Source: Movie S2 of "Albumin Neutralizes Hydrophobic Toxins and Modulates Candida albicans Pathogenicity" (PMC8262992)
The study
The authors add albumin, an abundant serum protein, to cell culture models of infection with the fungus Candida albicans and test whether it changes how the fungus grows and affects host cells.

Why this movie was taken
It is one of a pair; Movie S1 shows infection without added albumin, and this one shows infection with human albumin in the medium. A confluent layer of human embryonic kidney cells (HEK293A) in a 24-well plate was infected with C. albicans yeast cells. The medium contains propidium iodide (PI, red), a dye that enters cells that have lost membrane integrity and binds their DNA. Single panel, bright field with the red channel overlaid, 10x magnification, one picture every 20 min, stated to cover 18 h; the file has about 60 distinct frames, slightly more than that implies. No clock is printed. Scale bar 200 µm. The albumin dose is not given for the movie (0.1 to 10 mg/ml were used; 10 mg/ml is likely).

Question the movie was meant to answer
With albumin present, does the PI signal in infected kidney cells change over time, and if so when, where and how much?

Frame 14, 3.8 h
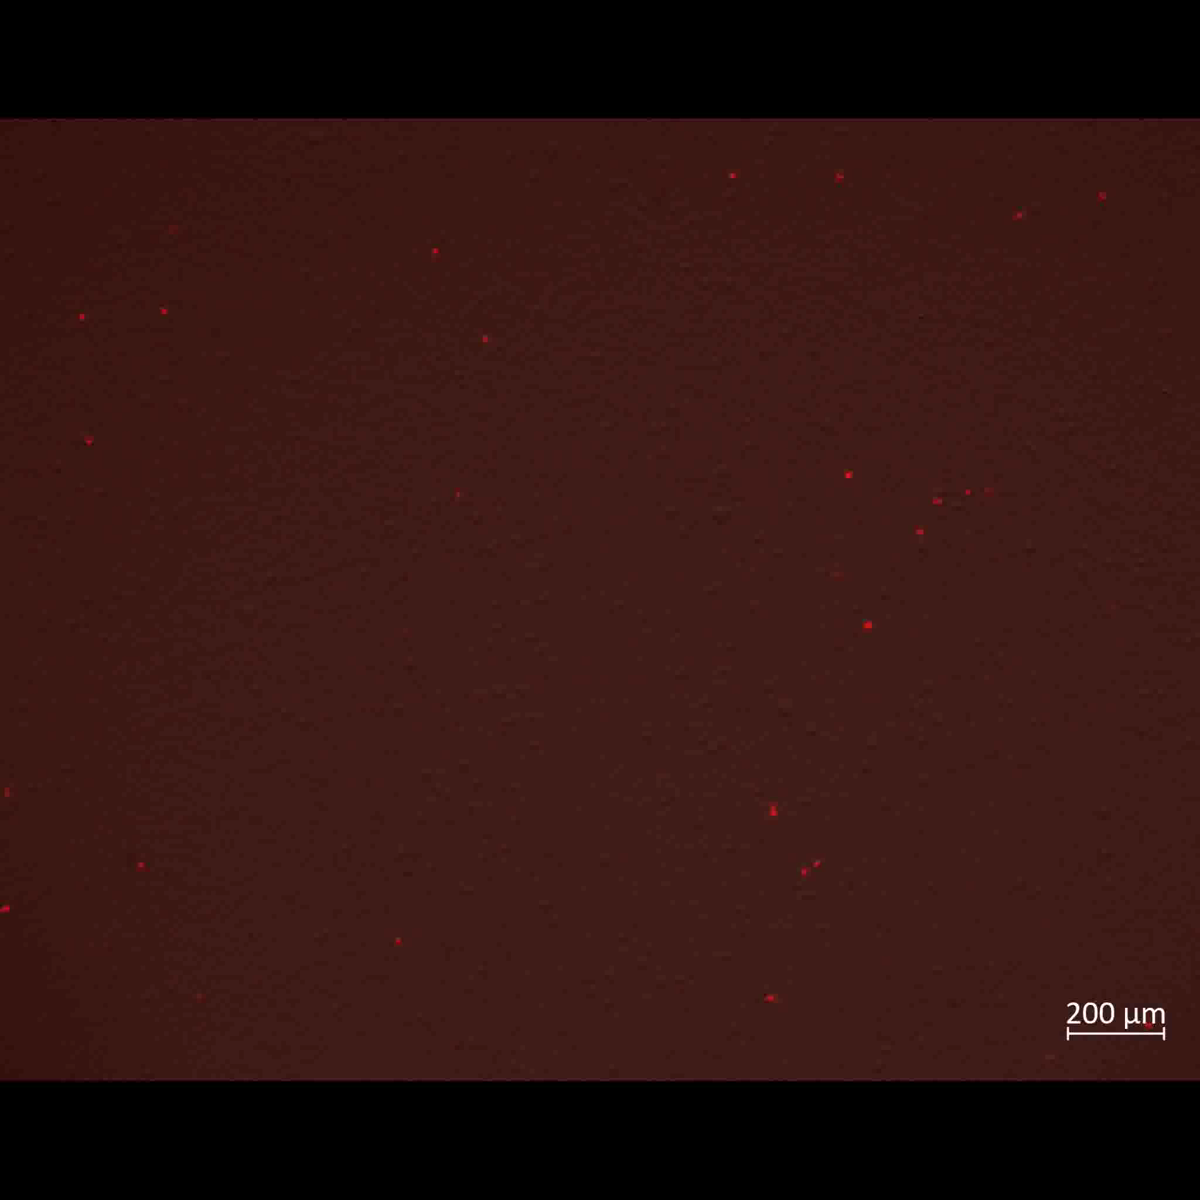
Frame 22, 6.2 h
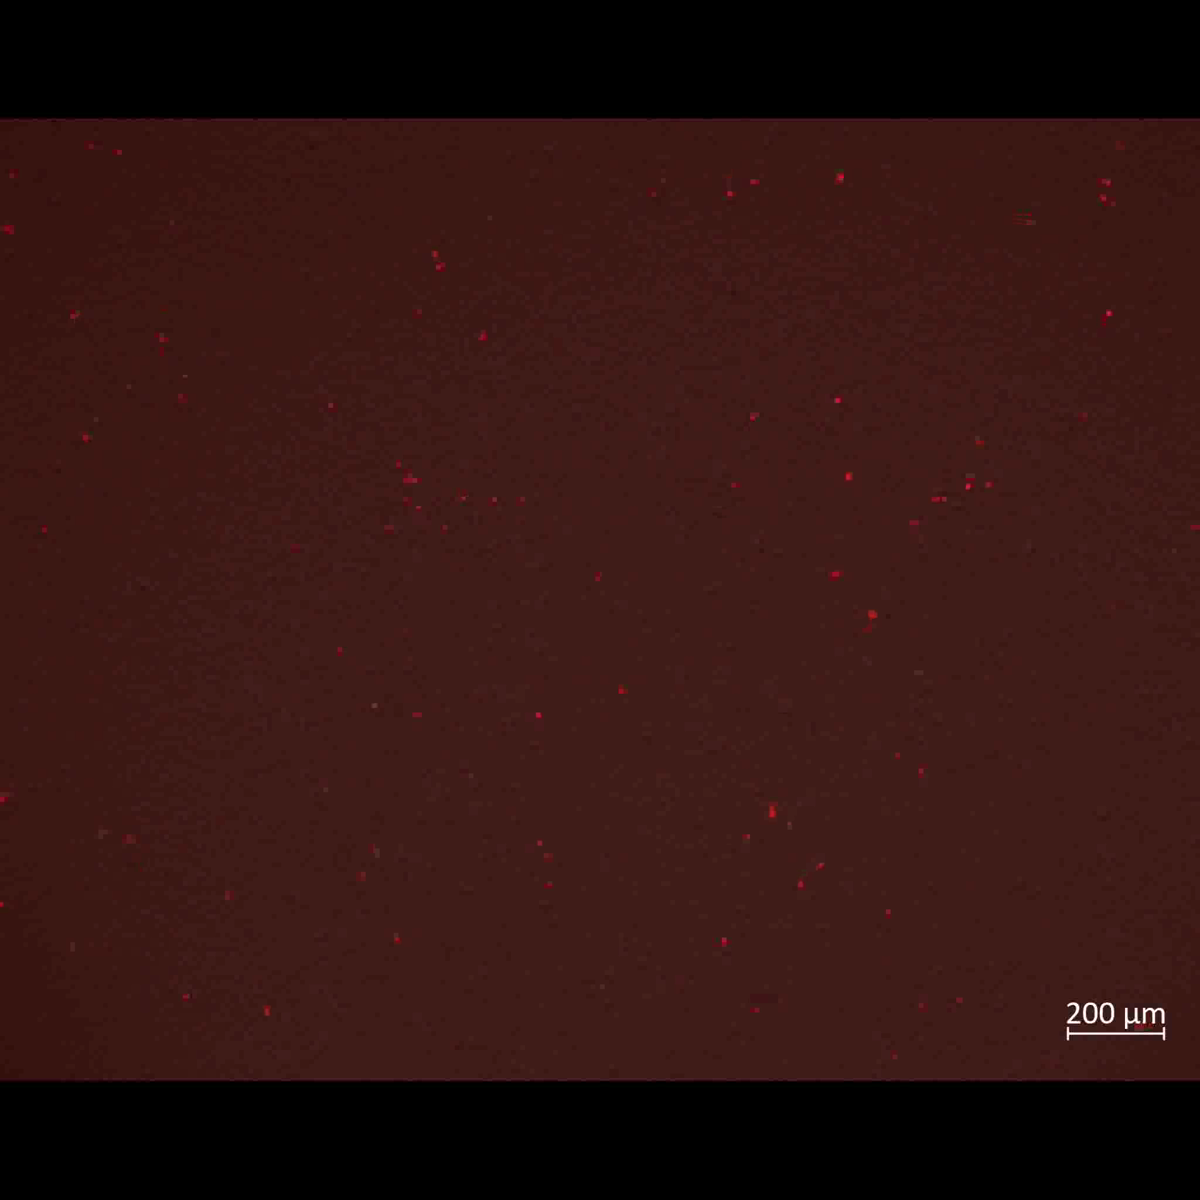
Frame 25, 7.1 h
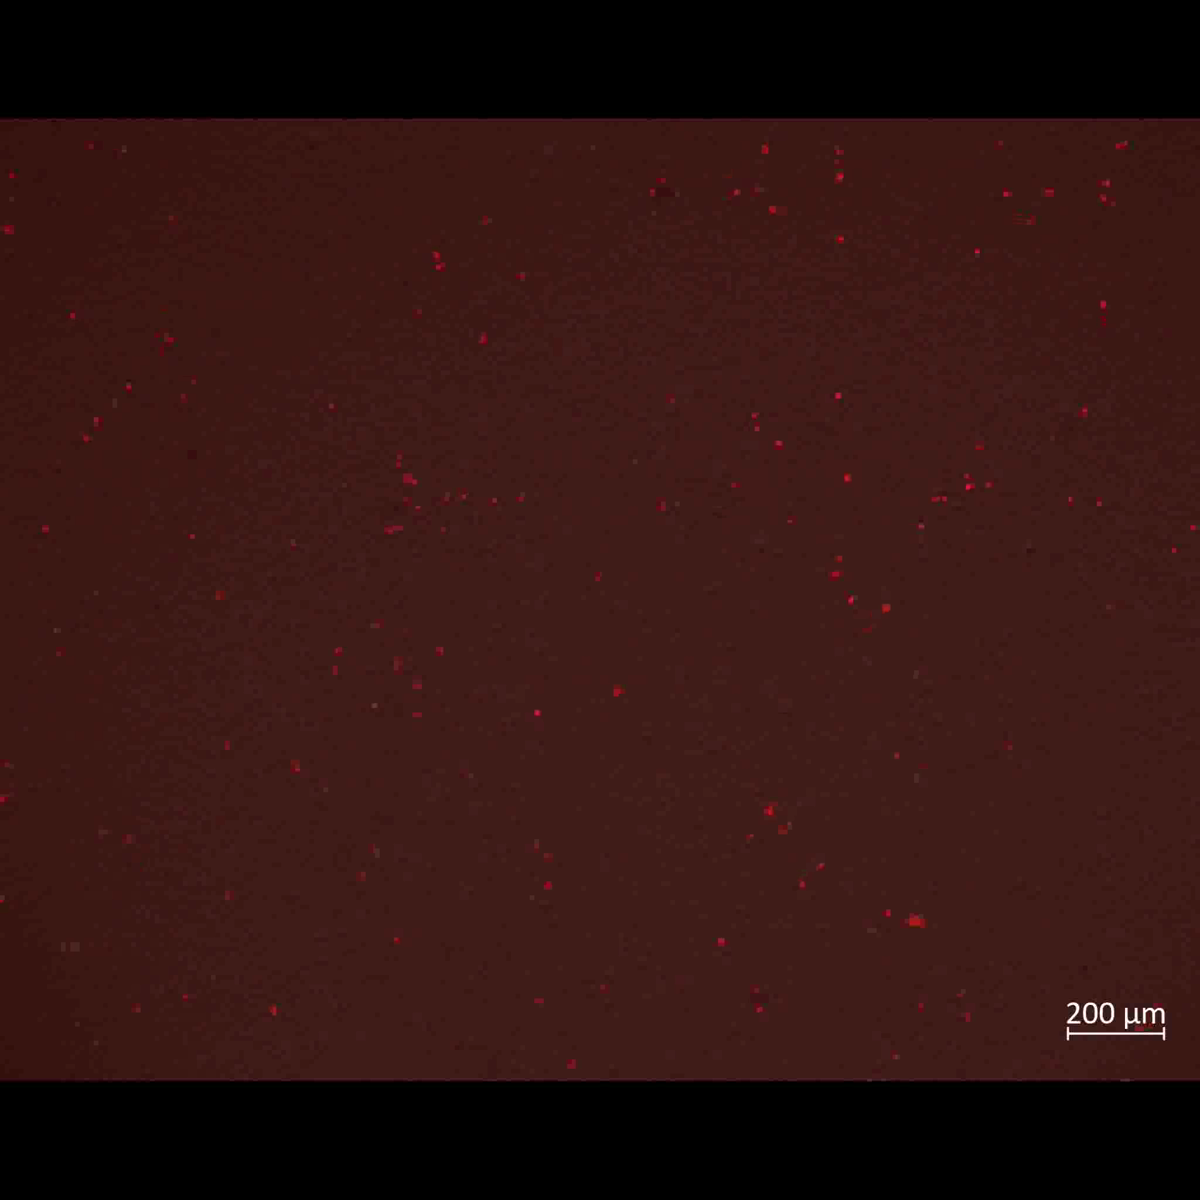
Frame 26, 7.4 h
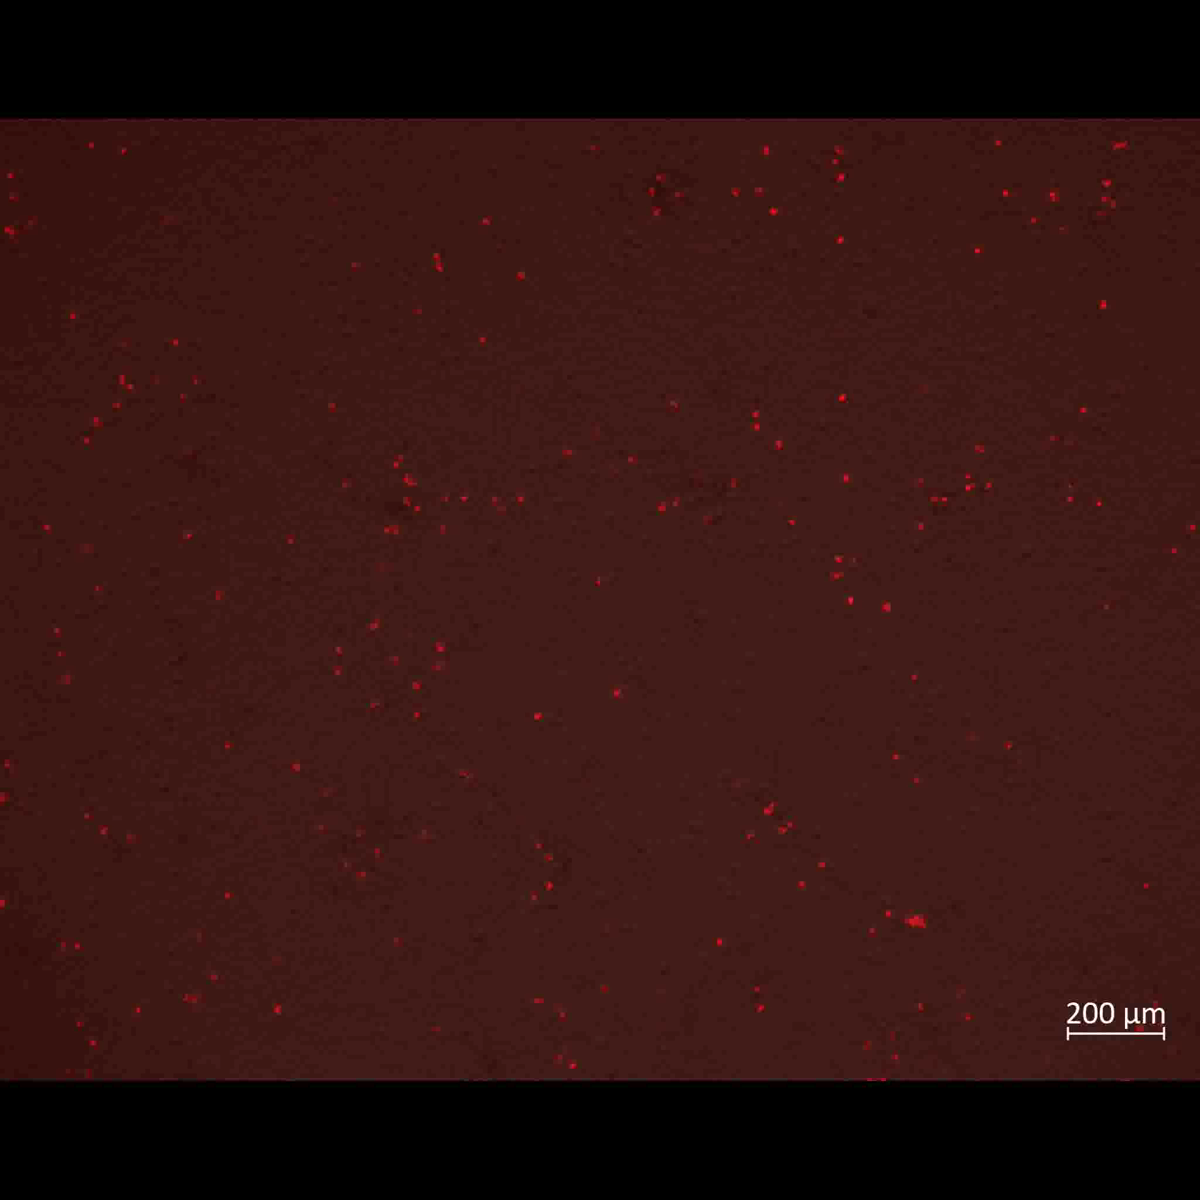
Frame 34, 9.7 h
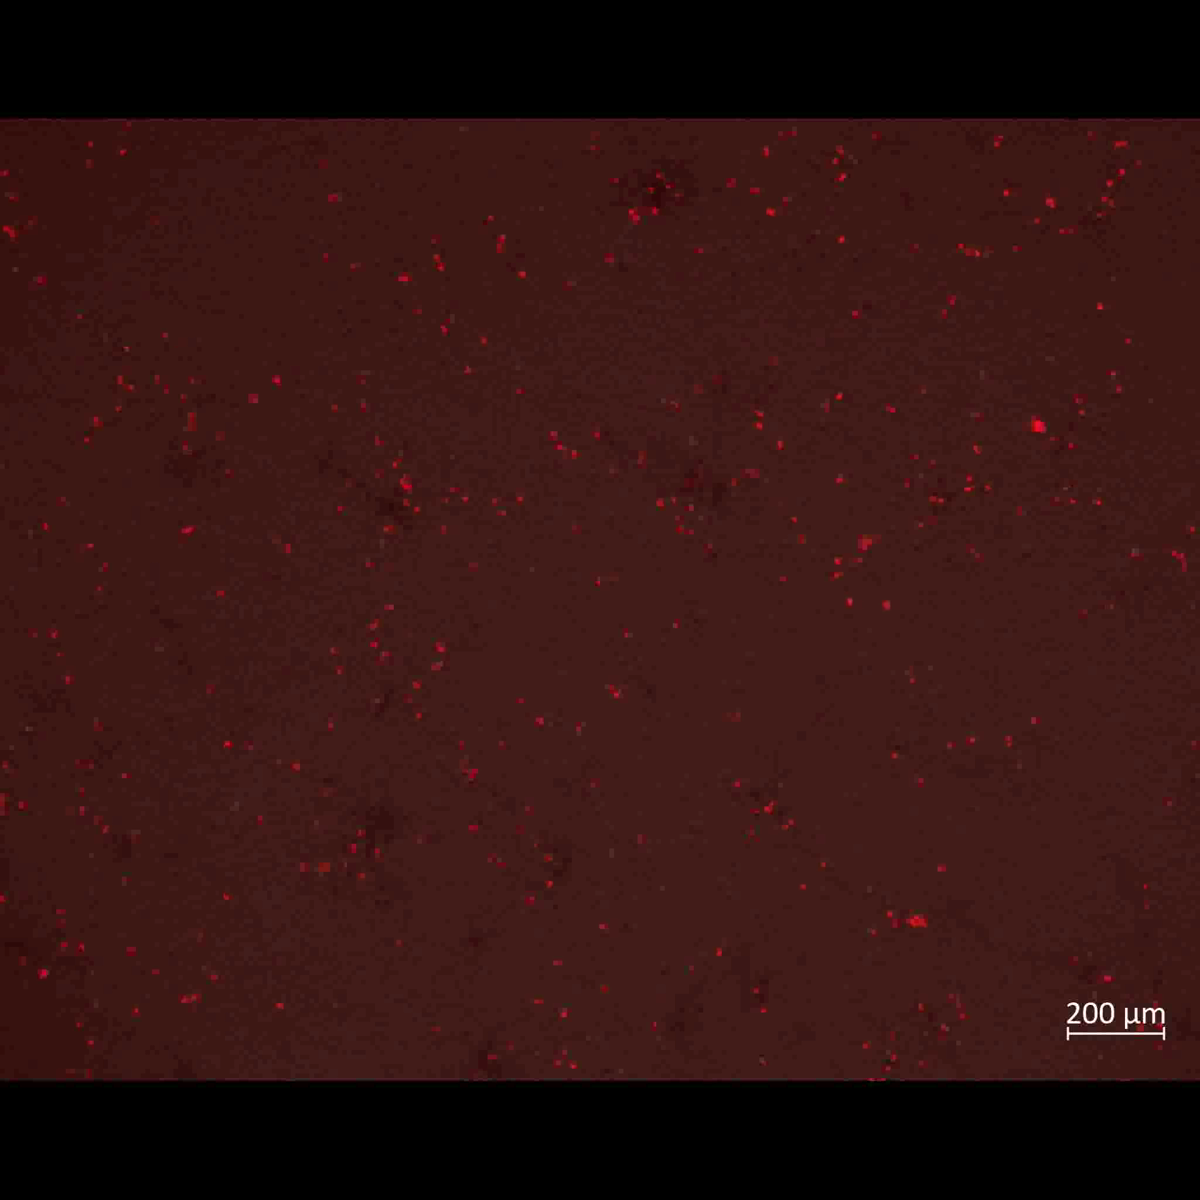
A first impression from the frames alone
Albumin seems to scale damage by a near-constant factor rather than simply postpone it. From the counts in the notes (Movie S1 is not in these sheets), points with and without albumin are about 27/80, 180/450, 480/1350 and 830-900/2600 at 3.8, 7.4, 10.9 and 18.0 h, so the ratio stays near one third (0.32-0.40). Inference: a finite toxin-binding buffer that fills up should protect strongly at first and then fail, giving a rising ratio. A steady ratio already present at 3.8 h, before microcolonies are visible, fits an effect proportional to injury, fewer effective fungal contacts from the start, or better general survival of kidney cells in albumin. Merging of points in S1 could conceal a falling ratio.

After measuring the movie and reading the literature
Albumin lowers kidney cell death; sharing rule unproven
In one pair of wells, Candida-infected kidney cells showed about a quarter to a third as many deaths with albumin as without it from roughly 4 to 18 hours, but the paper's own replicate curves, which already plot this, fit a slowed process as well as a constant share.

Kidney cells infected with Candida still die in albumin, only fewer of them. The first reader saw a fixed share and took it as evidence against albumin acting as a sponge that fills up.

What the movies show is limited: one field with albumin and one without, each with five usable times because compression refreshes every 12 frames. At 5 of 5 times there are fewer PI points with albumin: 22, 177, 504, 713, 1014 against 73, 517, 1718, 2484, 4003. The ratio is 0.30, 0.34, 0.29, 0.29, 0.25. This steadiness depends on the cut-off. Thresholds of 15 to 30 give a nearly flat 0.24 to 0.33, but the strictest gives a fall from 0.38 to 0.22, and correcting for crowding also lowers the late value to about 0.21. No measure shows a sustained rise. One factor fits the pair; a fixed delay fails, since the lag would grow from about 2 to 9 h.

The paper's replicate curves (Fig. 2F, n=3), read by hand, test this independently. The ratio is higher, 0.53, 0.58, 0.49, 0.48, 0.46, 0.40 from 4 to 18 h. A fixed delay is again rejected. But a time course slowed 1.65-fold fits as well as a constant share, and is better in 248 of 400 reading-error draws. So "not simply postponed" survives; "near-constant factor" does not survive as the only description.

Cause is untested here. A steady or falling ratio speaks against a sponge filling within 18 h. It does not speak against toxin binding: an excess reversible binder lowers free toxin by a nearly fixed fraction (toy model with assumed constants), though that model then drifts up late, which the data do not. The paper supports binding: 5 mg/ml neutralises 50 µM candidalysin, and preloaded albumin loses protection. The first reader's other causes look weaker. Adhesion is equal (on intestinal cells) and fungal growth is raised. Pre-treating kidney cells does not protect. Slightly lower dark cover with albumin in the movies weakly favours fewer fungi.

The movie's one third should not be trusted as a value. The layers differ at the start, crowded without albumin and flatter with it, and host cells could not be counted.

The nearest opened work is the source itself; next, a nanobody study with PI time courses and a model giving about 3 h delay of onset. What remains new is only the comparison of share, delay and slowing. The finding is ordinary: real as lower death, already plotted, and compatible with the authors' mechanism.

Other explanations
1. Slowed process: albumin stretches the time course about 1.65-fold. As good as a share in Fig. 2F, worse in the movie pair. This describes the curve rather than a cause; about 45% as the better description overall.
2. Unequal host layer or field (about 20% as main cause of the movie's value). For: denser, clumped, small-celled layer in S1; flatter cells with albumin; strong-contrast objects 921 against 300 at the lowest cut-off, and Fig. 2F shows weaker protection (0.4-0.6) than the movie. Against: protection persists over n=3. Focus may contribute; host cells could not be counted.
3. Fewer fungal contacts (about 5%). Against: adhesion unchanged, but tested on intestinal cells; CFU with albumin higher on intestinal and kidney cells; dark cover in the two movies 28/36, 51/54, 53/60 percent with/without at the last three refreshes (rough). It is slightly lower with albumin, which weakly favours this rival.
4. General survival benefit (about 10%). Against: albumin given to kidney cells before infection and removed does not protect. No uninfected movie exists.
5. Buffer filling during the movie (about 5%). Predicts a clear rise; none seen. Filling inside invasion pockets is not excluded.
6. Compression, merging, threshold. They change the value and the drift, not the sign.

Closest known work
PMC8262992 (source; opened in part): nearest. Same curves in replicate (Fig. 2F) and the mechanism. Left as new: only the explicit comparison of share, delay and stretch.
PMC10936171 (opened in passages, figures not seen): anti-candidalysin nanobody, PI-positive vaginal cells over 24 h, and a kinetic model described as delaying damage onset by about 3 h at 8 µM. Same: toxin neutraliser with PI time course. Differs: nanobody, other cells, described as a delay at one damage level.
PMC7752801 (opened in passages): albumin binds and inhibits streptolysin O; other toxin, no such comparison in what I read.
PMC8755444, PMC12847973 (abstracts only): membrane repair; different question.

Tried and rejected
Fixed delay: rejected in the pair and in Fig. 2F. Stretched time: poor in the pair, not rejected in Fig. 2F, so kept as a rival. Merging hiding a rise: rejected, correction lowers the late ratio. Dimmer spots with albumin: peak medians 81, 68, 64, 57, 56 against 64, 65, 63, 65, 59; slightly dimmer late, which probably explains the drift at strict thresholds but not a three- to fourfold gap. Counts between refreshes were not used for timing. Early dark cover is dominated by vignetting and blocks. Host-cell counts at t=0 and uninfected wells could not be obtained.

